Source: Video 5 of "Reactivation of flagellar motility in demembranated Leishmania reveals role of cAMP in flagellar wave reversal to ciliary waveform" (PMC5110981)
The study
The authors work with promastigotes (the flagellated, motile form) of the protozoan parasite Leishmania donovani. They strip the cell membrane with the detergent Triton X-100, add ATP to try to restart flagellar beating, and test how added chemicals affect the beat. Intact cells are filmed for comparison.

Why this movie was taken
It shows the live control, a single wild-type (AG83) promastigote that has not been treated with detergent, in Hank's balanced salt solution with 1% glucose at room temperature (about 24 °C). Single panel, differential interference contrast, 40X, no fluorescent marker; grey levels are optical contrast only. Camera speed 200 frames per second (5 ms per frame), playback 1/20 of real time. The file has 1001 frames but only about 102 distinct ones, so most are repeats. No clock is visible in the two frames supplied. Scale bar (white, bottom right) 10 µm.

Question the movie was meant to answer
How does the flagellum of an intact, live cell beat, where along it do waves start and which way do they travel, and how does the cell move?

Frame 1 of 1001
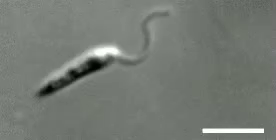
This is a single live *Leishmania donovani* promastigote, whose spindle-shaped body, about 15 µm long, tapers to the posterior end and carries one free flagellum of similar length at the anterior end. In this genus, a corset of microtubules beneath the membrane keeps the body stiff, and the flagellum emerges from a pocket near its basal body. Inside it, dynein motors burn ATP to slide the doublets of a 9+2 axoneme, and structural links turn that sliding into bending; a paraflagellar rod runs alongside. Other work shows that trypanosomatids can start waves at the tip and send them toward the base, pulling the cell flagellum-first, or send slower, asymmetric base-to-tip waves that turn it.

Because this cell keeps its membrane, its own ATP supply and its ionic control, it sets the standard for the detergent-stripped, ATP-reactivated cells. The flagellum now holds opposing bends, a broad one near the body and another toward the tip, roughly one wavelength in an S, while the body stays nearly straight. That shape fits an axoneme caught mid-beat, with sliding active in different directions along its length. One frame cannot show where the bends began, which way they travel, or whether the cell is swimming.

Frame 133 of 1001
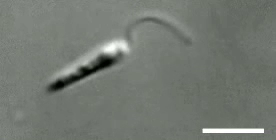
The flagellum is beating with tip-to-base waves, which pull the cell flagellum-first. The bend that began near the tip moves down to the body; an opposite bend then forms distally and follows it, and the next bend again appears at the tip. In axonemes, such alternation reflects dynein activity switching between opposing sets of doublets. In *Leishmania*, other work finds a docking complex that holds outer-arm dyneins along most of the distal axoneme; deleting it reduces tip-to-base beating and favours base-to-tip beating [PMC11971395], which this movie cannot test.

Assuming about 5 ms per distinct image, the shape repeats after about 50 ms, or roughly 20 Hz, and the interval covers over one beat. The stiff body rocks once per beat, probably balancing the flagellum's sideways forces and torque at negligible inertia. It returns to nearly its starting angle about 1.7 µm further forward, roughly 25–30 µm/s. Nearby debris stays put, so this is swimming rather than stage drift. The body's changing shading mostly reflects its angle to the DIC shear axis.

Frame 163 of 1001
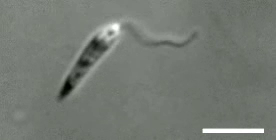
The flagellum sends its large bend into the base while an opposite bend starts at the tip, so bending still begins distally and travels toward the body. Over roughly 15 ms (three distinct images), the crest goes from about 5 µm along the flagellum to about 1 µm from the body, roughly 300 µm/s. At 20 Hz this implies a wavelength near the flagellum's length, matching the roughly one wave it carries.

As the bend reaches the base, the body swings about 20° and then almost stops. With viscosity dominating, it turns only while the flagellum applies unbalanced torque. The body's middle shifts about 1 µm forward and about as far sideways, so part of this movement is recoil within the beat; net progress needs whole cycles.

By the end, the following bend has spread proximally, with a shallow counter-bend splitting it. This may be locally uneven dynein-driven sliding or an out-of-plane wave seen in projection. The body also looks broader, with a small anterior spot visible, so it may be rolling slightly, though DIC shading changes with angle.

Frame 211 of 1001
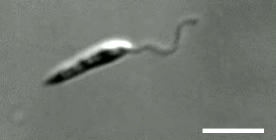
The flagellum keeps feeding bends from tip to base, and as they reach the body they swing it without carrying it forward. Over roughly 25 ms, the shallow counter-bend grows and travels from about 7 µm to about 2.5 µm from the body, roughly 200 µm/s. The bend ahead of it flattens into the base, while a sharp opposite bend forms at the tip. This fits dynein activity switching sides distally while earlier bends continue inward.

That counter-bend is therefore a genuine travelling bend, and the flagellum now carries about one and a half short waves, so my earlier one-wave description does not hold for every cycle.

The body turns almost 30°, its anterior and posterior ends moving in opposite directions, while its middle slips sideways by about 0.7 µm and back by about 0.3 µm, undoing part of the previous shift. This is the expected near-inertialess counter-rotation to flagellar torque, and it brings the body closer in line with the flagellum. The anterior spot fades and the body narrows, consistent with slight rolling, though DIC shading also changes with angle.

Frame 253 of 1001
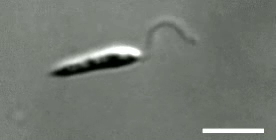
The flagellum now draws the body forward as one large distal bend grows and travels inward. Over roughly 20 ms, the bend nearest the body moves from about 6 µm along the flagellum to its base, while the bend that began near the tip shifts about 4 µm proximally and widens into a broad arch. Both travel at about 200–250 µm/s, so the tip-to-base direction holds. The earlier shallow counter-bend has run into the base, leaving fewer, larger waves; dynein-driven sliding in one direction is probably now spread over a longer stretch of axoneme.

The body's middle advances nearly 1 µm (45–50 µm/s), almost all in the first 10 ms and above the earlier cycle average, while the body turns about 10°. A base-directed wave pushes fluid rearward because a slender filament meets more drag sideways than lengthwise. However, the flagellar tip gains no forward ground and its distance from the body shrinks by about 2 µm, so some of this advance is probably the flagellum folding up and could be lost when it straightens.

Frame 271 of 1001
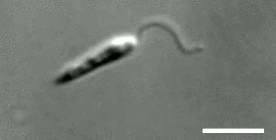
The flagellum pivots the body while starting another bend at its tip, and forward progress pauses. Over roughly 10 ms (two distinct image steps), the broad arch moves about 3 µm toward the body, roughly 300 µm/s, and an opposite bend appears near the tip, then deepens and shifts about 2.5 µm inward. This repeats the distal start and tip-to-base travel, with dynein-driven sliding probably now reversed in the distal axoneme. The preceding bend, which had kinked the flagellum at its base, is gone, so the flagellum leaves the body more nearly in line.

The body turns about 15°, its anterior end swinging toward the convex side of the arch and its posterior end the other way, while its middle shifts less than 0.5 µm. The flagellar tip moves about 1.5 µm, partly forward, and its reach from the body lengthens by about 2 µm. So far, the flagellum re-extends without pushing the body back: the last advance is held, weakening my suspicion that it would be lost on straightening.

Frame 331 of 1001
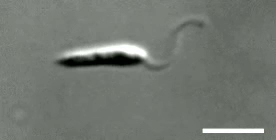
The flagellum passes its distal bend down to the base, and the body's swing reverses as it arrives. Over roughly 30 ms, the bend just inside the tip travels about 8 µm along the flagellum, nearly 300 µm/s, while the older arch ahead of it runs into the body and disappears. After about 20 ms, a new bend curving like that arch appears at the tip and spreads inward. The arch began roughly 50 ms earlier, so bends of the same sense recur at about 20 Hz, probably as dynein activity switches doublet sides.

While the arch occupies the base, the body turns about 10° in its previous direction, pauses, then turns back over 35° as the opposite bend takes over. Its middle advances a little over 1 µm, mostly during the end of the old swing and the start of the new one, without slipping back, so the earlier advance is again held.

The anterior spot reappears at the steepest body angle and fades on the return, so it tracks DIC orientation, weakening my earlier suggestion of rolling.

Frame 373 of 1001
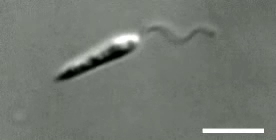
The flagellum runs its distal arch down into the base and then splits back into shorter waves, while the body swings and loses a little ground. Over roughly 20 ms, the arch's sharpest curve moves from about 11 µm to 3 µm from the body, 300–400 µm/s, so travel remains tip-to-base. Midway, the arch flattens and an opposite bend appears within it, about 5 µm inside the tip, then deepens and shifts inward. The earlier counter-bend looked similar about 100 ms (two beats) ago, so not every bend starts at the very tip; dynein switching can probably begin well inside the distal flagellum.

The body briefly finishes its previous swing, then turns back about 25° once the arch reaches the base, as expected for counter-rotation. The flagellum's reach lengthens by about 2 µm, while the body's middle slips back about 0.7 µm, mostly in the first 10 ms, so re-extension may give up a little of each advance after all.

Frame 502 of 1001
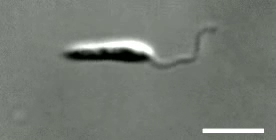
The flagellum clears its short waves into the base and replaces them with larger ones, carrying the cell forward overall. The shallow counter-bend seen earlier first deepens while moving inward, then disappears into the body. The bend behind it grows into a broad arch and travels about 9 µm from near the tip to the base in roughly 45 ms (about 200 µm/s), while an opposite bend starts distally. The first same-sense bends pass the inner flagellum only about 40 ms apart, so the beat briefly quickens to about 25 Hz as the short wave clears.

The body's swing follows the bends reaching the inner flagellum: it turns about 18° for the short bend, back over 30° for the arch, then about 45° for the next, broader bend, probably because longer bends exert more torque. Its middle nets about 2 µm forward over about 65 ms, roughly 30 µm/s, so small backward slips are outweighed.

The latest broad bend is now flattening midway, perhaps splitting again, with sliding probably uneven along it, as a new bend forms at the tip.

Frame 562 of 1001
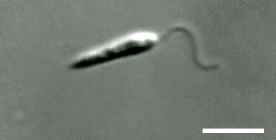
The flagellum replaces its flattened bend with a broad opposite arch and draws the body forward. Over about 30 ms, the arch's crest travels from near the tip to about 4 µm from the body, roughly 300 µm/s. The flattened bend ahead shrinks into the base with only a faint counter-curve, so the suspected split never becomes a strong wave; local sliding was probably too weak to sustain it.

The next bend starts at the very tip after about 20 ms and now sits where the arch began, with opposite curvature. Half a beat therefore takes 25–30 ms, or 17–20 Hz.

The body turns nearly 10° further, then back almost 30°. This reversal starts with the crest still about 8 µm away, so I overstated the control of the basal bend: torque sums along the whole flagellum, and the distal part's sideways sweep probably pushes the anterior end the opposite way. The body's middle gains about 1 µm, mostly in the last 15 ms.

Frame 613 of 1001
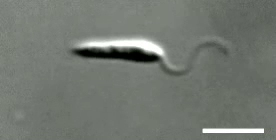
The flagellum completes a regular half-beat, sending the tip-born bend inward as a single smooth arch while the older arch shrinks into the base. Over about 25 ms, the newer bend travels roughly 8 µm to within about 4 µm of the body, again near 300 µm/s. It neither splits nor flattens, so dynein-driven sliding was probably more even along the axoneme than in the cycles with short waves. After about 15 ms, an opposite bend starts at the tip, roughly 25 ms after the previous onset, which keeps the beat near 20 Hz.

The body turns a few degrees further, stalls, then swings back over 25°. As before, this reversal starts with the incoming crest 8–9 µm away, just as the old arch vanishes at the base. That fits torque summed along the flagellum, though the coincidence cannot separate distal from basal contributions. The body's middle gains about 0.6 µm (near 25 µm/s), and the flagellar tip also moves forward about 1.5 µm, so this advance is not simply the flagellum folding up.

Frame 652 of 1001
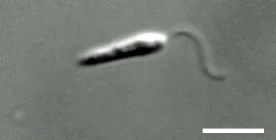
The flagellum runs its smooth arch toward the base and starts the opposite bend, drawing the body forward. Over roughly 20 ms, the arch travels 7–8 µm, to about 4 µm from the body, at 300–400 µm/s, without splitting. The older bend shrinks into the base as the arch approaches. After about 15 ms, the next bend hooks the tip, roughly 25 ms after the previous onset, so regular switching of dynein activity near 20 Hz probably continues.

The body turns about 5° further in its old direction during the first 5 ms, then swings back over 20°. It reverses while the tip is only about halfway through its sideways sweep, but its fastest turning comes when that sweep is almost over, which weakens my earlier suggestion that the distal sweep drives it. The inner flagellum, where the arch replaces the old basal bend, probably supplies more of the torque.

The body's middle gains about 0.7 µm (35 µm/s), but the tip ends slightly further back, so part of this gain is probably folding.

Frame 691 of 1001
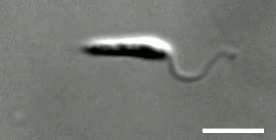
The flagellum completes another half-beat, passing its tip-born bend inward as a smooth arch and turning the body back. Over about 20 ms, the arch moves from roughly 11 µm to 5–6 µm from the body, near 300 µm/s, while the older arch runs into the base and vanishes. An opposite bend appears at the tip after about 15 ms and is clear by the end, 20–25 ms after the last onset, so dynein switching probably stays regular.

The body turns about 5° further, stalls, then swings back over 20° in the last 10 ms. About half of the tip's sideways sweep comes before this reversal and half accompanies it, so the timing fits torque from the inner flagellum but leaves room for a distal share. The body's middle gains about 0.8 µm (40 µm/s) and the tip moves forward too, so this gain is not simply folding.

During the swing, the anterior end curves toward the flagellum's steep exit. The cortex there probably flexes under basal load, so "stiff" was too absolute, although rolling of an asymmetric body could look similar.

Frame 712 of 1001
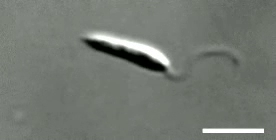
The flagellum continues its half-beat, driving the old arch toward the base while the tip-born bend widens behind it, and it pivots the body without pulling it forward. Over about 10 ms, the old arch moves from about 5 µm to 2–2.5 µm from the body, near 300 µm/s, and the newer bend shifts about 2 µm inward. No further tip bend is clear yet, as expected so soon after the last onset.

The body turns about 11°, then only 6°, making roughly 40° for the whole swing. Its ends move oppositely while its middle is pushed about 0.7 µm sideways. Torque is probably fading as the old arch shortens against the base and the opposite bend takes over more of the flagellum. The link between them fades, probably because of its DIC orientation, though out-of-plane bending is possible.

The anterior curve persists as the flagellum leaves more in line with the body, so my earlier flexing interpretation is weaker; some of this curve is probably resting cell shape.

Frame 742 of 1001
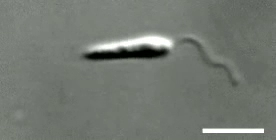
The flagellum sends its broad arch to the base and turns the body back, while an opposite bend begins inside the arch instead of at the tip. Over roughly 15 ms, the arch's crest moves from about 8 µm to 2–3 µm from the body, 300–400 µm/s, and the old basal bend disappears first. The arch flattens midway, then forms a counter-bend 4–5 µm inside the tip that deepens and shifts slightly inward, while the tip keeps the arch's curvature. Dynein switching therefore probably began within the distal third. A similar split came about 180 ms ago, so split waves are intermittent.

The body turns back only about 3° as the basal bend vanishes, then about 12° per 5 ms, over 25° in all. Its middle gains at most 0.3 µm, so most of this movement is recoil. The anterior curve keeps its direction through this reversal, favouring resting cell shape over flexing under load.

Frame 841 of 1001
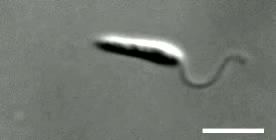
The flagellum turns its split bend into a real travelling wave, then returns to broad arches and pulls the body forward. The counter-bend deepens and runs from about 7 µm to 2 µm from the body in roughly 25 ms (200 µm/s), with the distal remnant of the arch following it at a similar speed. Meanwhile a bend of the same sense as the counter-bend starts at the tip, only 20–25 ms after it. Because the counter-bend had a head start of about 5 µm, the two pass the same point about 30–35 ms apart, still sooner than the usual 45–50 ms. The split therefore shortens one beat, probably by an early, local switch in dynein activity.

While short opposing bends share the flagellum, the body turns about 5° further, back about 10°, then nearly stalls, probably because their torques partly cancel. As the tip-born broad arch takes over the inner flagellum, the body swings about 17° in the last 10 ms.

Its middle gains nearly 2 µm over about 50 ms (35–40 µm/s), somewhat more of it late. The tip advances just over 1 µm too, so this is mainly swimming, not folding.

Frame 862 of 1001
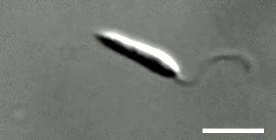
The flagellum runs its broad arch down toward the base while the opposite, tip-born bend widens behind it, and it pivots the body without gaining ground. Over about 10 ms, the arch moves from roughly 5 µm to 2–2.5 µm from the body, near 300 µm/s, and the distal bend shifts about 2.5 µm inward. No further tip bend is clear yet.

The body turns about 11°, then only 4°, completing a swing of just over 30°. Its ends move oppositely and its middle is pushed about 0.8 µm, almost all sideways, so this is recoil, with torque probably fading as the arch shortens at the base.

This nearly repeats the shape and movement about 75 ms earlier, including the faint link between bends, which favours DIC orientation over a chance out-of-plane bend. A steady 20 Hz beat would be half a cycle out by now; instead two whole beats have fitted into those 75 ms, so the beat ran near 27 Hz. The split probably hastened this by switching dynein activity before the next tip bend was due.

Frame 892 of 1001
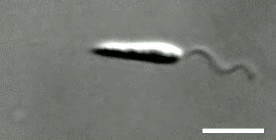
The flagellum splits its broad arch again, so dynein switching has probably begun well inside the tip once more, not at the very end. Over roughly 15 ms, the arch's crest moves from about 8 µm to 2.5 µm from the body, while the old basal bend disappears. The arch flattens midway, and a counter-bend then appears about 5 µm inside the tip, deepens and shifts nearly 1 µm inward, while the tip keeps the arch's curvature. The crest's speed (over 350 µm/s) is probably inflated because the counter-bend takes over the arch's distal part.

The body turns back about 4°, then 10°, then 8°, fastest once the basal bend has gone. Its middle shifts less than 0.5 µm, so this is recoil without net progress.

The same sequence came 75 ms earlier, and a similar one about 260 ms earlier, each time in an arch of the same sense: the flagellum probably has a repeatable tendency to split this arch.

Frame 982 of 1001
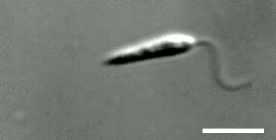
The flagellum turns its latest split into full-sized waves and steadily pulls the body forward. Over about 30 ms, the counter-bend deepens and travels from about 8 µm along the flagellum to its base (roughly 250 µm/s). The distal remnant of the split arch follows, widens into a broad arch and nears the body by the end.

The next bend of the counter-bend's sense appears at the tip after about 35 ms, then spreads inward. The two pass the same point about 45 ms apart, a whole beat, so this split did not quicken the following wave as the previous one did. Dynein switching was probably displaced from the tip without changing the rhythm.

The body finishes its old swing, turns back about 14°, stalls as the counter-bend fades at the base, then reverses about 25° in 15 ms. Its middle advances about 2 µm (45 µm/s) without visible backward slip. The tip gains almost no forward ground, so some advance may still reflect changed flagellar shape.

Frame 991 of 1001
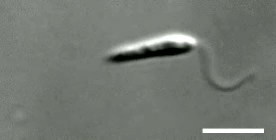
The flagellum pushes its older arch into the base while the opposite bend behind it widens and moves inward, so tip-to-base travel continues. Over about 5 ms (one distinct image step), the basal crest shrinks from about 2 µm out almost to the body. The following bend moves from roughly 11 µm to 9.5 µm along the flagellum, near 300 µm/s. It stays a single smooth arch, so dynein-driven sliding is probably fairly even along it, though earlier arches split only later in their travel. No new tip bend is clear, as expected only 10–15 ms after the last onset.

The body turns 2–3°, its ends moving oppositely, much slower than the preceding swing. Torque is probably small while control passes from the shrinking basal arch to the next bend. Its middle moves less than 0.2 µm, so forward progress pauses, while the flagellar tip moves mainly sideways.

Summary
The promastigote swims flagellum-first because its flagellum sends bends toward the body, pushing fluid rearward. In this system, dynein burns ATP to slide axonemal doublets, and alternating activity on opposing sides probably makes the alternating bends. Assuming 5 ms per distinct image, the movie lasts about 0.5 s, with ten to eleven beats at about 20–22 Hz, within the 20–25 Hz reported for this beat in *Leishmania* [PMC7595685]. Bends mostly travel at 200–400 µm/s. The body rocks about 30° in a typical half-beat, from about 5° when short waves share the flagellum to about 50°, counter-rotating against flagellar torque, and it advances unevenly, with occasional small slips and sideways shifts. Its middle still gains about 12–13 µm, roughly 25 µm/s, while nearby debris stays put.

The waveform and timing vary. Broad bends split into shorter waves near 0.08, 0.19, 0.37 and 0.45 s; smooth, broad arches dominate around 0.28–0.35 s. Beats last about 55 ms early on, but two shorten to about 37 ms around the 0.37 s split. The beat never stops, and no sustained base-to-tip wave appears. DIC shows bending and movement; dynein switching is inferred.

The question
The flagellum beats with alternating, nearly planar-looking bends that start distally and travel tip-to-base, and the cell swims flagellum-first with a rocking body. The movie answers this clearly for this one cell. Frames 1–133 show the first full cycle, 562–691 show repeated tip-born arches moving inward, and frames 1 and 991 show the net advance. Initiation is usually at the very tip, but frames 163–211, 373, 742 and 892 show bends that arise about 5 µm inside it, so "distal 40%" is safer.

Half a second of one cell cannot show how typical this is, whether the beat ever reverses, or its three-dimensional form; in *L. mexicana* the beat plane can change within a beat [PMC6737910]. The detergent-treated comparison is not shown here.

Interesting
1. The flagellum repeatedly splits a broad bend, the last three times in the same sense. This could mean that dynein regulation differs between doublet sides, or that the distal axoneme buckles or switches early. I am confident of the splitting, less so of its one-sidedness, because the first split was in the opposite sense. Kymographs of curvature over many beats, with outer-arm or docking-factor mutants, would test it.

2. The cell's path veers steadily to one side, by roughly 35–50°. *Leishmania* is known to tend toward curved paths [PMC6737910]. A small static curvature or unequal opposing bends could steer it without a change to base-to-tip beating; in the second half the flagellum's mean curvature is slightly biased toward the side of the turn. I am confident of the turn but not its cause; nearby surfaces or rolling could contribute. Longer tracks and three-dimensional imaging would separate these.

3. The body's turning rate follows the curvature of the inner flagellum, 3–5 µm from the body, better than that of the distal flagellum. The body reverses about midway through the tip's sideways sweep, about 10 ms after the tip turns. Inner-flagellum torque may therefore dominate rocking, but in a travelling wave every position is correlated, so timing alone cannot prove it. Resistive-force calculations from traced shapes, or laser-shortened flagella, could test it.

